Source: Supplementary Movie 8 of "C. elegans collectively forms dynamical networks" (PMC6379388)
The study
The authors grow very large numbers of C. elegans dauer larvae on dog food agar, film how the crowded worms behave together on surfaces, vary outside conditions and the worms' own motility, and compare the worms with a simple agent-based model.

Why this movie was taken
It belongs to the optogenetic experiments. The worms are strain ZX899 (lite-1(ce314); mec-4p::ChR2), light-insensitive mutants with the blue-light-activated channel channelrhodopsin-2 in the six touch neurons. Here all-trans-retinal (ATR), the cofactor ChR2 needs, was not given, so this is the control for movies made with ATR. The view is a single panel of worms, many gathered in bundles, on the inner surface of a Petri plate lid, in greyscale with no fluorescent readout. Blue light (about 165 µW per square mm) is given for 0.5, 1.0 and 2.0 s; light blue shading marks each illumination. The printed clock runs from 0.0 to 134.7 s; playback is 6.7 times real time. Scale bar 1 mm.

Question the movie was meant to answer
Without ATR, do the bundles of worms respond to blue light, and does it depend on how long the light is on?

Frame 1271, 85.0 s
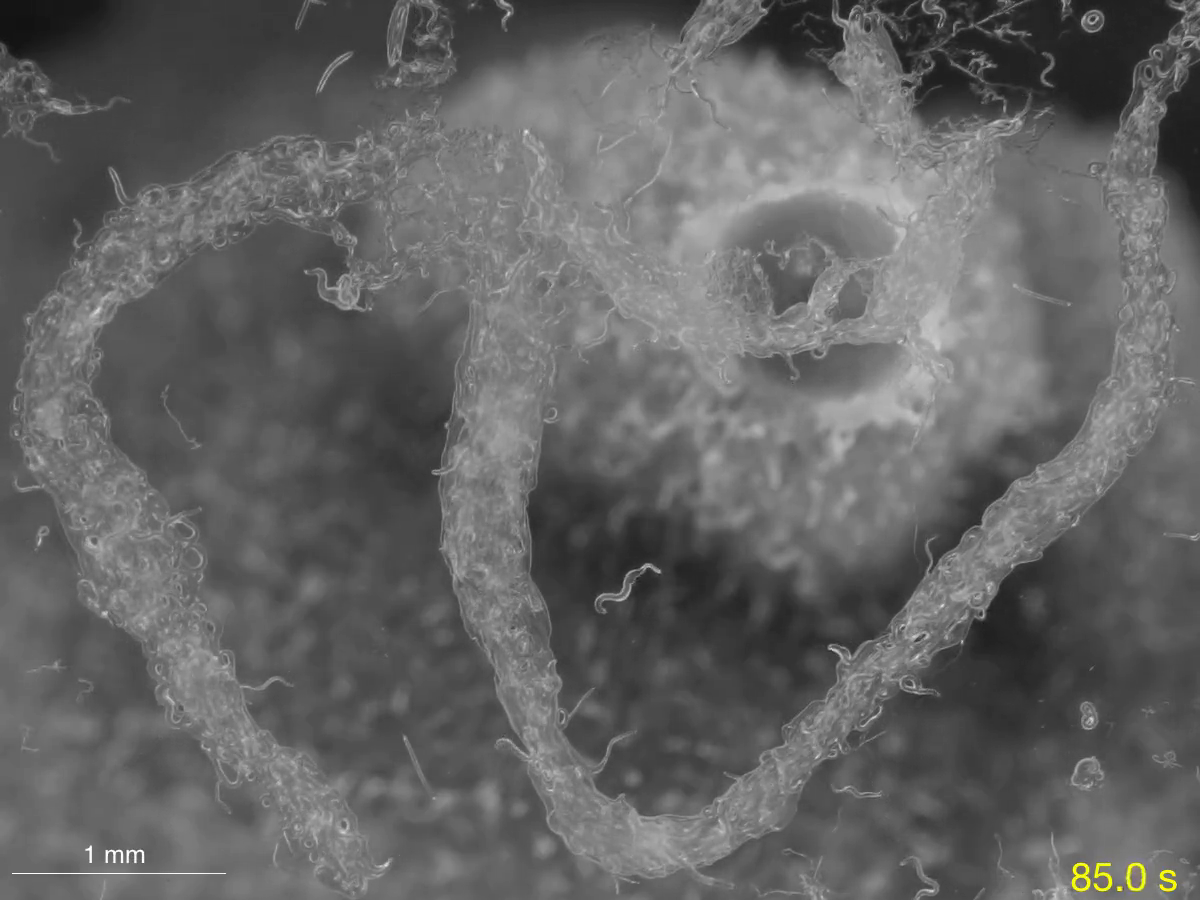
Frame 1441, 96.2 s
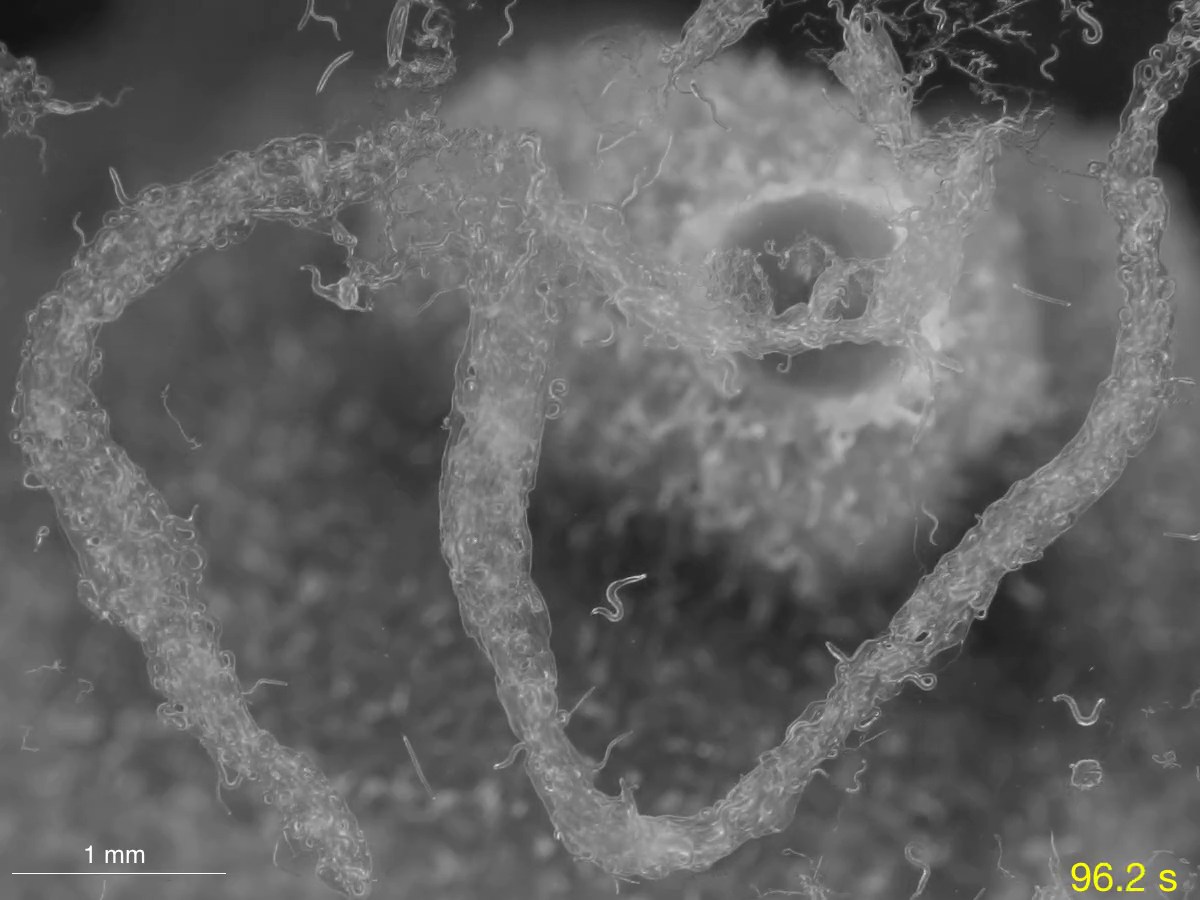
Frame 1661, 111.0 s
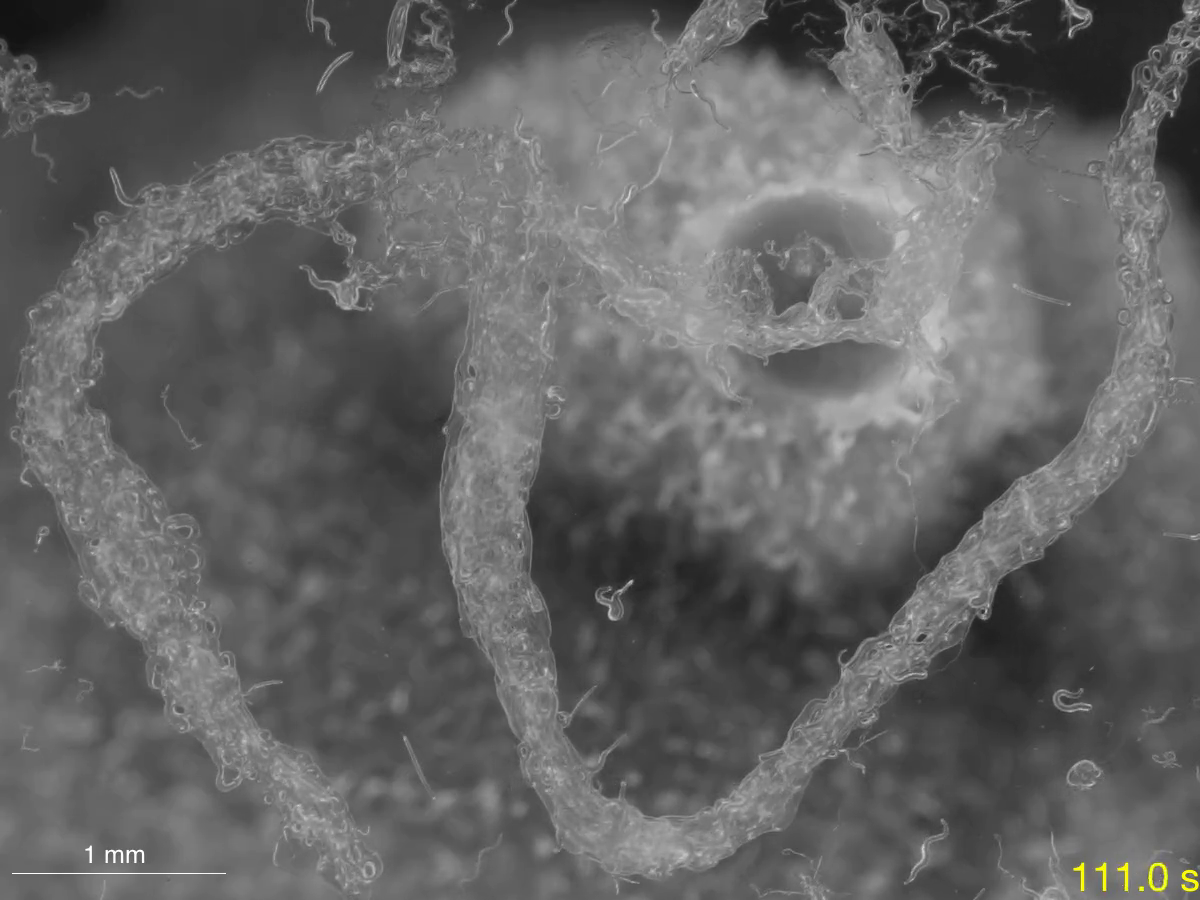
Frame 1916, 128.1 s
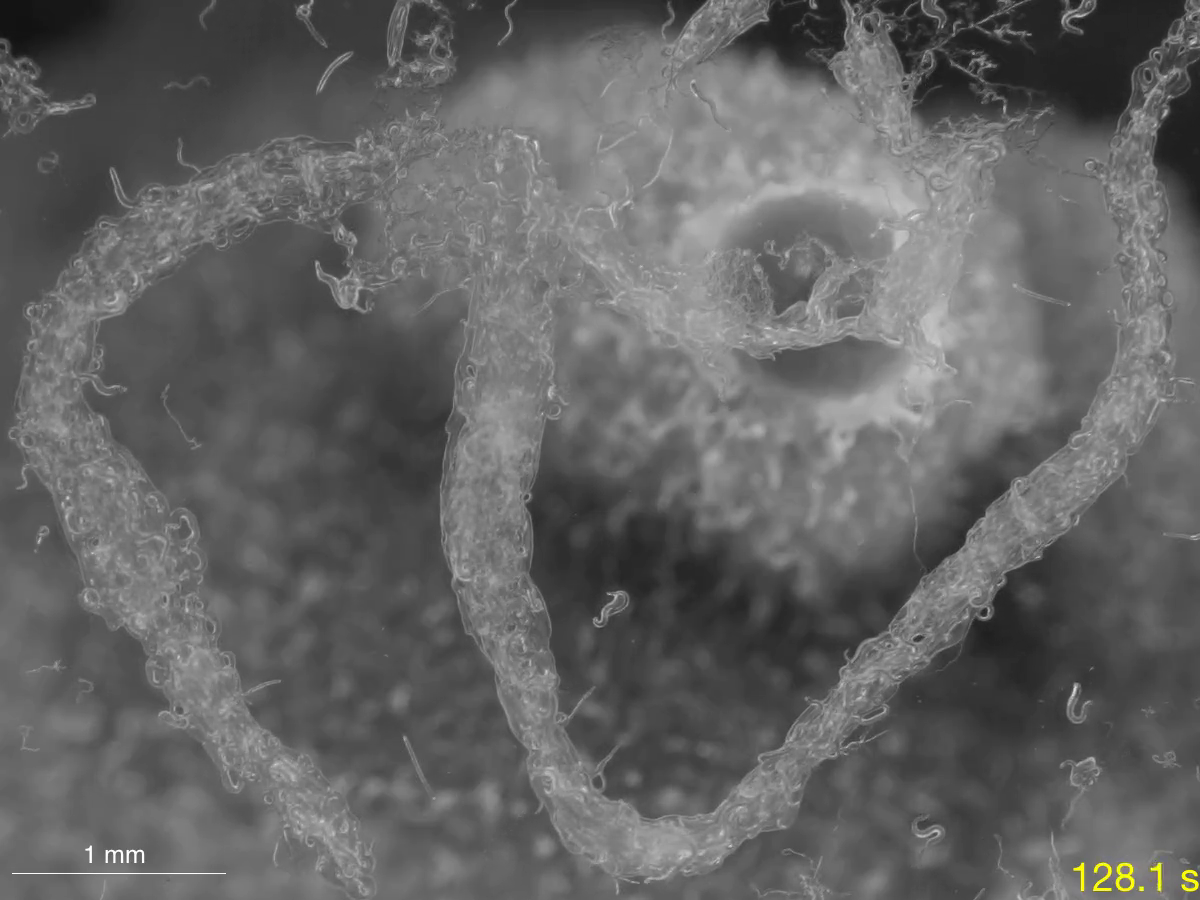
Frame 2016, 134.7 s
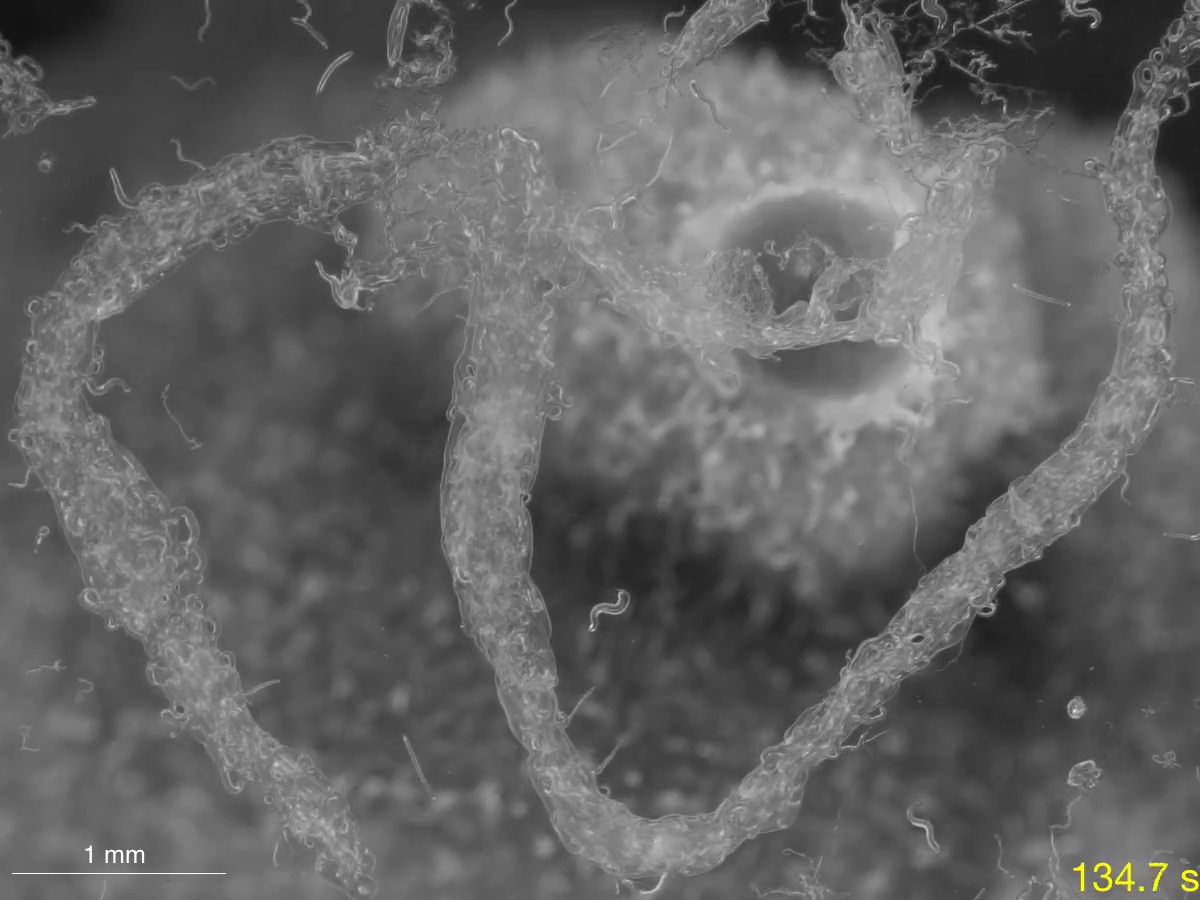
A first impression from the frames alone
A freed worm travels along a thin thread that was already there. Seen: a faint thread joins the bundle region and the strand from the first frames. An end emerges from about 81 s, the worm comes free by about 96 s, moves in line with the thread, slows from about 30 to 15 µm/s by 111 s, and lies next to the strand at the end. Most other free bodies stay nearly in place. Inference: the thread may be a moisture line, slime or old worm track that gives traction and guides worms between bundles, a possible way for the network to lay or reinforce links.

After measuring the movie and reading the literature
A worm joins a thread that then brightens
In one event, a worm crossing bare plastic met the faint upper end of a thin line between two groups of worms, and the line then became longer and brighter; nothing shows that the line guided the worm, or that the worm caused the change.

This is one event: one worm and one thread. The tests that would settle it, chemistry of the thread and contrast of many threads with and without passing worms, cannot be run on this movie.

Seen: a worm leaves the right-hand bundle, crosses bare lid and ends beside the strand below the opening, and a thin stationary line is present there from the first frame. The first account needs correcting. Before the worm comes, the line is clear only in its lower half; its upper part is close to background. The worm does not use the clear part. It crosses bare surface 30-130 µm to the right, its head meets the faint upper end at frames 1473-1481, it overlaps the line around 1545-1561, and then wanders to the left.

Guidance or traction is not supported. Speed was about 32 µm/s before contact and 33 on the line, and the worm was already heading towards the strand. In the second contact in this movie, at the lower right, a worm that began on a thread left it sideways from the tip. Isolated worms in Movie 9 did not re-use paths more than crowding explains, though that test had no positive control.

What the first reader missed is that the line changed. After contact the upper part became clear and the lower part, which the body never covered, gained 48% in contrast, while two static lines changed by +1% and -4% and the second thread by +9%. The slope change falls near frame 1581. 

Several measurements speak against a causal role. The lower part had already stepped up at frame ~373 with no worm there, and the upper part rose before contact. About 39% of the later rise falls on two compression keyframes. Brightening did not clearly spread from the worm's end (p 0.15), and the bundle edge crept about 5 px towards the line meanwhile. The approach path left no mark.

The simplest reading is a damp or mucoid residue replenished by a wet worm (about 0.4), closely followed by wetting from the bundle or other local change unrelated to this worm (about 0.35). Surface tension of water around worms is established in this system, and starved C. elegans make mucoid threads that scaffold webs (PMC12757804). The source text and its four figures show no such thread. Blue light had ended more than 25 s before the worm came free. 

A follow-up would film threads at high magnification and compare contrast before and after worm passages with unvisited threads. If unvisited threads brighten as much, the idea fails.

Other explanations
1. Gain of contrast independent of this worm (liquid from the bundle or strand, local humidity or drying), with a chance meeting of worm and line: ~0.35. For: earlier steps at ~373 and 1281, moving bundle edge, no clear spread from the worm's end. Against: slope change near frame 1581, just after contact.
2. The line guided the worm or gave traction (first reader): ~0.1. For: 61-63% of the body on the line at frames 1545-1561. Against: speed 32 µm/s before contact and 33 on the line, both below the paper's 87 ± 30 µm/s; the worm was already heading up; it then wandered off to the left; in the second contact the worm left its thread sideways from the tip. So 0 of 2 contacts shows lasting following.
3. Compression or focus artefact for the gain: ~0.1. For: 4.7 of 12.1 levels at two keyframes. Against: 7.4 levels between keyframes; raw peak 99 to 109 over unchanged background ~86; two static lines constant.
4. Scratch or dry fibre: ~0.05. For: fixed position. Against: contrast changes while two other static lines do not.
5. Response to blue light: last pulse ended by clock 70 s and the worm came free at ~96 s; no temporal link.

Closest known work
PMC12757804 (opened) is the nearest: starved C. elegans aggregate on thread-like, mucoid, protein-rich, water-insoluble, probably worm-derived material that attracts them and scaffolds web-like structures. Same: thin threads joined to worm networks. Differs: agar, mixed stages, days. Left as new: one thread on a dry plastic lid gaining length and contrast within ~40 s of a worm's contact, cause untested. 
PMC6379388 (source, opened): water surface tension attraction and networks; no thread. 
PMC6522220 and PMC10940270 (found by search, not opened): aggregation rules of C. elegans; group movement of insect-parasitic nematodes. 
Searches on trail following and capillary films gave nothing closer; older work outside the open collection may exist.

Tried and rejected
First worm tracking locked on to the bundle edge; discarded and re-run with a tighter mask. The automatic trace of the line above y 483 followed background blobs, so only y 484-567 is used. Path re-use in Movie 9: 0.614 against 0.545-0.615 for shifted maps, no excess, no positive control; residual after passage 0.22 against -0.11 grey levels, too small to interpret. Thread search in Movies 6 and 7: none picked out, but the downsampled positive control was not scored, so not evidence of absence. Top-down spread of brightening: not established (rho 0.49, p 0.15, n = 10 bins). A fibre pulled along by the worm: unlikely, since a dark gap near y 515 keeps its place.

